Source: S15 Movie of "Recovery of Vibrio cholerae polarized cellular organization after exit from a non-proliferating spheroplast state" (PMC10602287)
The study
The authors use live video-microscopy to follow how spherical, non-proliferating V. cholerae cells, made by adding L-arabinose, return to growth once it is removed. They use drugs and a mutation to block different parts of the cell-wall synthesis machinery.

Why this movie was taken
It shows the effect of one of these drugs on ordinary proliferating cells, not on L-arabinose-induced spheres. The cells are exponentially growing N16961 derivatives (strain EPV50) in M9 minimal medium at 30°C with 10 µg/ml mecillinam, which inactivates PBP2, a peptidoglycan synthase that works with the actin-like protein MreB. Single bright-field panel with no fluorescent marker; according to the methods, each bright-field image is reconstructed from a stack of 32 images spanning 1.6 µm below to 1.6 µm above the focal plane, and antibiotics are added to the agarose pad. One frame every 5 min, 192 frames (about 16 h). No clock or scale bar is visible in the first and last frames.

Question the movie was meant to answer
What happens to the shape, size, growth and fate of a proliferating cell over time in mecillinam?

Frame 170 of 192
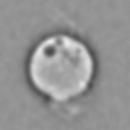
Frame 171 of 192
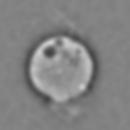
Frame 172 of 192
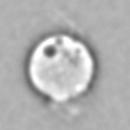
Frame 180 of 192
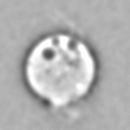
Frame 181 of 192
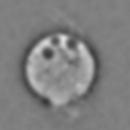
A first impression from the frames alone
One compartment shrinks while its neighbour swells, then it refills. Seen: the first compartment is round and growing at 170-175. It is clearly narrower at 186, when the newer pocket has swollen sharply, and it is darker and slightly larger again by 191. The earlier cleft (159) had also broken into spots (164) before becoming a round compartment (170). Inference: these pockets may be a dynamic fluid system that fills, empties and possibly exchanges content through a connected periplasm or internal membrane tubules, somewhat like a contractile vacuole. The timing is suggestive, but there is only one such episode, and a change in depth could alter one profile.

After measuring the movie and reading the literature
Dark pocket shrinks, then regrows beside swelling neighbour
In one giant round cholera cell made by mecillinam, a dark internal pocket looked smaller and paler over about half an hour as a second pocket opened nearby, then partly regrew while that neighbour kept growing, which does not look like a simple trade of fluid between the two.

The test that would settle this, the raw z-stack, is not available: I can show that a pocket's image shrank and partly regrew, once, in one cell, but not that its volume did.

Mecillinam blocks side-wall growth, and the surviving daughter in this movie inflates into a sphere of roughly 5.7 µm. Late on, dark round pockets appear in it. The first reader saw one shrink as a neighbour swelled, then refill, and suggested a connected fluid system.

The observation holds. After correcting for display rescaling, the first pocket's half-depth radius falls from 5.4 to 4.1 px between frames 177 and 186, most of it between 178 and 183. Integrated darkness falls from about 120 to 30, then recovers to 64-70 by 191-192. A third pocket at the top edge darkens meanwhile and edge sharpness is stable, so whole-field focus and contrast are unlikely causes. Another faint feature does fade over the same period, so local depth change remains open: the pocket is under 1 µm, drifts outward, and sits in a cell thicker than the 3.2 µm stack.

Exchange with the neighbour is mixed but weak. Treated as spheres, the neighbour gains about six times what the first pocket loses, and in the refill both grow together (r = +0.87). Yet during the fall the two are opposed (r = -0.92) and their summed darkness is nearly constant, as exchange would predict; two opposite trends could give the same. The top-edge spot is another possible partner: one cleft at 153-160 seems to split into that spot and the first pocket.

Other movies show that such pockets can shrink alone, though in L-arabinose spheroplasts. In A22 (S16) a closed pocket goes from 201 to 97 px between frames 80 and 140 and is gone by about 200. In mecillinam (S17) one fades by about frame 90; Fig 2C,D shows both. In S1 and Fig 1A the equivalent pocket carries periplasmic mCherry. A refill was seen in 0 of 5 other movies at sampled frames, and no replicate of this condition exists.

The paper says only that proliferating mecillinam cells round up and grow until lysis. The nearest work I opened, PMC7264237, shows successive vacuoles in enlarged wall-inhibited bacteria, the younger growing faster. I found no refill cycle in the limited open literature searched.

Verdict: a real change in the image, a single case; true emptying and refilling is my slight favourite over a depth shift, and the mechanism is untested.

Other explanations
1. A moved in depth or rolled at constant volume (about 0.35). For: A drifts outward, about 18 to 23 px from the cell centroid; the cell is thicker than the stack; a sub-micron pocket partly out of range would pale and narrow together; feature D also fades. Against: recovery happens while the outward drift continues, and C darkens meanwhile. Not excluded.
2. Exchange mainly with B, or a contractile-vacuole-like system (about 0.1). For: A's decline starts as B appears; A+B darkness is roughly constant over 179-186. Against: sphere-volume mismatch, same-sign refill, one cycle only.
3. Transfer from A to C through their former neck (a variant of the best guess). C deepens 0.48 to 0.81 as A pales, but C does not fall when A refills.
4. Display, saturation or focus artefact (about 0.05). Opposed by C and by edge sharpness.

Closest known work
Nearest opened: PMC7264237 (in part): enlarging wall-inhibited E. faecalis and Lelliottia cells form membrane-bound vacuoles; in its Fig 1 time-lapse a second vacuole grows faster than the first until sizes match. Same: successive vacuoles in one giant cell. Differs: species, drug, and no shrinkage then regrowth in the passages read.
PMC10602287 (source, opened): same species and drug, dark periplasmic pockets that are engulfed and vanish; differs in starting from L-arabinose spheroplasts, no refill.
PMC4401780 (passages): V. cholerae antibiotic spheres gather periplasm into one compartment; no volume cycle in the passages read.
PMC12528386 (passages): E. coli widened by A22 changes periplasmic thickness; no pockets in the passages read.
PMC9500057 (abstract only): L-forms invaginate membrane into vesicles of outside fluid. PMC7590531 (abstract only): vacuoles enlarge with protoplasts.
From memory, not found by search: E. coli mre/mrd mutants with membrane involution and endocytosis; a lead only.
Left as new: one apparent shrink-and-partial-refill in a mecillinam giant V. cholerae cell.

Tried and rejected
Gaussian fits to A ran to the width bound (18.8 px) because of curved background. Watershed areas for B and C leaked into A and the halo, and the first radial area for B included the halo; replaced by the convex-hull mask of a check, which still treats an edge notch as a closed pocket. Hole detection in S17 misses the open stages, so S17 rests on the montage. In S14 a dark comma rounds up at about 238-241 and fades by 243, just before a gap opens beside it at 244: too crowded to assign.

